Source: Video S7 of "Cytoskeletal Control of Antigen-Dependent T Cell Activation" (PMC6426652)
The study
The authors use Jurkat T cells expressing a single defined T cell receptor (1G4). They let the cells settle on gels or glass coated with different stimulating antigens or anti-CD3 antibodies, and measure forces and actin behaviour at the contact.

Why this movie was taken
It is an example of the photobleaching method used to examine actin in the contact. A 1G4 Jurkat T cell is being activated on a glass coverslip coated with the peptide-MHC HLA-9V; no drug is mentioned. Actin carries a SNAP tag labelled with SNAP-Cell-505 and is shown in gray; brighter means more labelled actin. Before the movie, a circle about 1 µm across in the outer part of the cell (the lamellipodium, near the cell edge) was bleached with full-power 488 nm laser light, leaving a dark spot as a mark in the actin. Single panel, confocal, 37°C. Frames are about 0.22 s apart; the printed clock runs from 0.5 to 14.5 s. Scale bar 1 µm.

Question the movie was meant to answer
What happens over time to the bleached spot, in position, shape and brightness, and to the nearby cell edge?

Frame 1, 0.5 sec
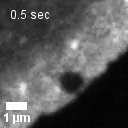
The T cell has spread on the HLA-9V coat, and its 1G4 receptors presumably drive the actin assembly that holds the contact open. Labelled actin is concentrated in a lamellipodial band a few micrometres wide along the cell margin and is sparser toward the cell centre, the usual layout of an activated T cell contact. The band is mottled and carries a few dense foci, perhaps small actin-rich protrusions or patches, so the network is uneven.

In T cell contacts generally, Arp2/3-branched filaments grow at the edge membrane, and the network flows inward, pushed by that growth and in places pulled by myosin, while filaments disassemble farther in. Bleaching destroys fluorescence but should leave the filaments in place, so the dark disc is a mark on existing actin rather than a hole. If the network flows, the mark should move inward; if subunits turn over or diffuse in, it should fill where it stands.

At 0.5 s the mark is still round and about 1 µm wide. It is not empty: it keeps about 15% of the signal of the surrounding network, which could be incompletely bleached filaments, out-of-focus light or free labelled actin that has already diffused in. A thin, dim rim of labelled actin separates it from the membrane; this single frame cannot show whether that rim escaped the laser or was newly assembled.

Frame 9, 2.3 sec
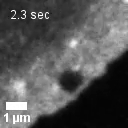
The lamellipodial network appears to be starting to move inward while the cell edge holds its place. The bleached mark has shifted less than 0.1 µm toward the cell center in 1.8 s, and dense foci beside and behind it have shifted similarly. The nearby margin has not drawn back with them, so drift of the whole cell is an unlikely cause, though the displacement is still too small for a reliable speed.

The rim of labelled actin between mark and membrane is now slightly wider and more distinct. New filaments are probably assembling at the membrane from labelled monomers and pushing older, bleached network back.

The mark stays round and dark. Free actin monomers should cross 1 µm in well under a second, so most actin here is probably held in filaments that have barely exchanged subunits yet. One dense focus farther along the band has broadened, perhaps by local assembly or clustering.

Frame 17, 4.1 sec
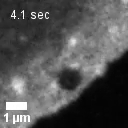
The lamellipodial network is now clearly flowing inward, while assembly at the membrane probably replaces what leaves. The bleached mark has moved roughly another 0.1 µm toward the cell center in 1.8 s, or about 0.05 µm/s, and foci flanking it and farther inward have moved the same way. The strip of labelled actin between mark and membrane has widened to about 0.5 µm, which strengthens the case that it includes actin added since the bleach.

The edge is not merely holding: it has advanced by about 0.1 µm since 0.5 s, both ahead of the mark and about 1.5 µm along the margin. There a small bulge forms as a new actin focus appears just behind it, between about 3 and 4 s. The edge advances while the network behind it moves back, so filament growth there is probably briefly outpacing the flow.

The mark remains round, so neighbouring parts of the network are moving together with little shear, as a crosslinked meshwork would. Its interior has brightened from about 15% to 22% of the surrounding network, beyond flicker, although the network itself is dimming slightly. Some labelled actin is therefore probably entering, as diffusing actin or by exchange, but transport still dominates. The mark cannot show whether membrane-driven pushing or myosin pulling moves the network.

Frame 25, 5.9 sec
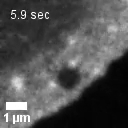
The lamellipodial network keeps flowing inward at a steady pace. The bleached mark moves just under another 0.1 µm toward the cell center in 1.8 s, still about 0.05 µm/s, and most neighbouring foci shift roughly with it.

The membrane ahead of the mark has crept slightly farther out, to a little over 0.1 µm beyond its first position, so the strip of labelled actin widens again, to about 0.6 µm. Beside the margin focus, the bulge formed by 4.1 s persists and broadens slightly while that focus moves inward. Opposite motion of edge and network fits filament growth at the membrane locally outpacing the flow, and argues further against whole-cell drift.

Actin is being redistributed within the moving band. The small patch on the mark's inner border, an elongated streak at 4.1 s, is more compact and carries about twice its earlier excess signal, probably from added or gathered filaments. The compact focus farther inward, fading since about 3 s, has lost contrast again as its filaments disassemble, disperse or leave the focal plane. The mark is still round; its interior has risen to about a quarter of the network's brightness, so a small labelled fraction is still entering it.

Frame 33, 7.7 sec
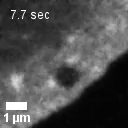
The lamellipodial network keeps flowing inward at nearly the same speed, with no sign of a pulse or stall. The bleached mark moves about 0.1 µm toward the cell center in 1.8 s, between 0.05 and 0.06 µm/s, and the foci on either side of it move similarly. The membrane ahead holds its place, so the labelled strip between mark and edge widens again, to about 0.7 µm, as expected if filament growth at the membrane still balances the flow. The bulge near the margin focus has partly flattened, so growth outran the flow there only for a few seconds.

The actin patch on the mark's inner border has spread back into an elongated streak and now sits slightly farther from the mark. Only its shape reverted: it has kept the signal gained by 5.9 s while the network around it dimmed. Filaments are therefore probably gathering or assembling there, with continual remodelling of their arrangement.

The mark stays roughly round and dark. Its interior has not brightened further since 5.9 s; subunit exchange or filament mixing is too slow to fill it.

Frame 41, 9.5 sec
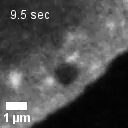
The lamellipodial network continues its inward flow at about the same pace. The bleached mark moves about 0.11 µm toward the cell center in 1.8 s (roughly 0.06 µm/s, within measuring error of the earlier pace), and the foci on either side keep step with it. The membrane ahead slips back by a few hundredths of a micrometre at most, so the labelled strip ahead of the mark still widens, consistent with continued filament growth at the edge.

Elsewhere the margin is less balanced. In front of the large focus on one flank, about 2 µm from the mark, a dent has been filling and the edge is now about 0.2 µm farther out than at the start. About 2.5 µm away along the other flank it has drawn back by nearly 0.1 µm. Growth and flow are thus matched only locally.

The mark now looks a little broader and flatter on its inner side and narrower toward the membrane. Small differences in flow across the meshwork, or labelled filaments moving in along its border, could cause this, but the change is slight. The interior is slightly brighter, though transport is still well ahead of exchange.

Farther inward, the focus that has been losing contrast since about 3 s has now spread into a diffuse patch. Its filaments are probably disassembling or dispersing near the band's inner limit, although a shift out of the focal plane is also possible.

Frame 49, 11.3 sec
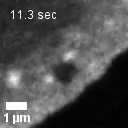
The lamellipodial network keeps flowing inward. The bleached mark moves about 0.1 µm toward the cell center in 1.8 s, near 0.05 µm/s. The nearby membrane still holds within about 0.1 µm, and the labelled strip ahead of the mark widens again, to about 0.9 µm, as expected if filament growth at the edge keeps replacing what leaves.

The mark has become more clearly triangular, broad on its inner side and tapered toward the membrane, while its middle stays dark. Its interior is barely brighter than at 9.5 s, so the new outline fits local deformation or mixing of the meshwork at the border better than uniform subunit exchange.

The patch at the inner border is more compact and clearly stronger while moving with the flow, so actin is still accumulating or being gathered there. The large focus on one flank and the small one beside the mark also stand out more, mostly because the network around them has dimmed while they have held their brightness. The foci on the other flank only flicker or fade with the band. Imaging bleaching could dim the band generally, but the foci that hold or gain signal are probably retaining or adding filaments.

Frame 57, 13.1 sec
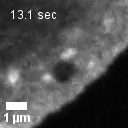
The lamellipodial network keeps flowing inward at a similar pace. The bleached mark moves nearly 0.1 µm toward the cell center in 1.8 s, a little under 0.05 µm/s, and the foci flanking it and at its inner border move by similar amounts. The nearby membrane has barely moved. Summed since 0.5 s, the mark has travelled roughly 0.65 µm while the edge ended close to where it began, so continued filament growth at the membrane remains the likeliest source of the labelled strip ahead of the mark.

The mark is still about 1 µm wide and dark. Its outline flickers from frame to frame, but on average it stays slightly triangular, tapered toward the membrane, so a small deformation or mixing at its border has persisted. Its interior is now about 30% as bright as the surrounding network. Most of the marked filaments have therefore kept their bleached subunits for about 13 s, while a minor labelled fraction has entered as free actin or by exchange.

The inner-border patch has lengthened again and is slightly stronger, consistent with remodelling of a site that has been gaining actin.

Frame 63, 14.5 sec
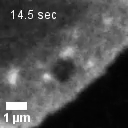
The lamellipodial network keeps flowing inward to the last frame. The bleached mark moves another 0.05-0.07 µm toward the cell center in 1.4 s, and the foci keep moving inward. The membrane ahead holds or slips back by a few hundredths of a micrometre, so filament growth there roughly matches the flow. Over the movie, the mark has travelled about 0.7 µm in 14 s, near 0.05 µm/s or 3 µm/min, and the labelled strip in front of it is now about 1 µm wide.

The mark ends about 1 µm wide and slightly triangular. It is far dimmer than the surrounding network, at about a third of its brightness, but nearly twice as bright as at 0.5 s while the rest of the band has dimmed. It has therefore refilled slightly; slow exchange or free labelled actin are the likeliest sources, with out-of-focus light a possible contribution. Transport still clearly outweighs recovery.

The diffuse patch farther inward remains, without fading further in this last interval. Whether membrane pushing or myosin pulling drives the flow remains open without a perturbation.

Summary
The activated T cell keeps a band of actin network along its margin moving like a treadmill. From 0.5 to 14.5 s, the bleached mark and most nearby foci move steadily toward the cell center, about 0.7 µm in 14 s (near 0.05 µm/s, 3 µm/min). The edge ahead of the mark creeps out by about 0.1 µm until roughly 6 s, then slips most of the way back, so the labelled strip between them widens at every interval, from roughly 0.2-0.3 µm to about 1 µm. The likeliest source is new filaments assembling at the membrane as fast as the older network leaves.

The mark stays much darker than the network and keeps its width, becoming slightly triangular from about 9.5 s onward. Neighbouring parts of the network therefore travel together with little distortion. Its interior rises from about 15% to 32% of the network's brightness, so most marked filaments keep their subunits while a minor labelled fraction enters. Actin foci build up, change shape and disperse within the moving network. From other work, flow in the T cell lamellipodium is generated by Arp2/3-dependent growth at the edge and polymerization-driven flow persists when myosin 2 is inhibited, whereas myosin 2 arcs contribute farther in (PMC5560663); this movie cannot test that.

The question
The mark moves inward at about 0.05 µm/s, without a clear stall, while the edge ahead of it stays within a little over 0.1 µm of its start and ends almost where it began. The mark keeps its width of about 1 µm and goes from round to slightly triangular, tapered toward the membrane. It partly recovers: its signal nearly doubles, about half of the rise coming in the first 4 s, but it ends at only a third of the network's brightness. The movie answers this clearly for position and edge: 0.5, 7.7 and 14.5 s show the separation growing, and the co-moving foci argue against whole-cell drift. Shape is fairly clear. The recovery is real in these frames, because unbleached parts of the band dim meanwhile, but its source is open. In melanoma lamellipodia free actin is about a quarter of the total and refills a bleached zone within 6 s (PMC2652108), so free actin could account for much of it; slow exchange, focus and unknown display scaling could add. One mark in one cell cannot show typical behaviour.

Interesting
1. Foci build up during the flow. By 4.1 s one is distinct near the margin and another at the mark's inner border; both then move inward, and the second gains signal until about 12 s while the network around it dims. It lies away from the edge, so actin may also assemble or cluster there. In mouse T cells, WASP builds such foci from fresh actin at receptor microclusters (PMC4355629). Moderately sure of the build-up; the cause is a guess. Test: image Arp2/3, WASP and receptor with actin, in 3D.

2. A bright focus at the band's inner side moves inward but fades from about 3 s and is a diffuse patch by about 9.5 s. Disassembly, perhaps by cofilin, is possible, as is leaving the focal plane. The fading is clear, its cause uncertain. Test: z-stacks with labelled cofilin, then cofilin perturbation.

3. The margin moves unevenly. In front of the large focus, about 2 µm from the mark, a dent fills in by roughly 0.3 µm, mostly by 9.5 s. Near the margin focus a bulge of about 0.1 µm forms by 4 s and partly flattens, and about 2.5 µm from the mark on that flank the edge draws back by about 0.1 µm. The network near these places keeps flowing inward, so assembly may locally exceed or lag behind the flow, or membrane tension may smooth the edge. The dent filling is clear, the smaller shifts less so. Test: map edge and flow speeds around many cells, with Arp2/3 inhibition.

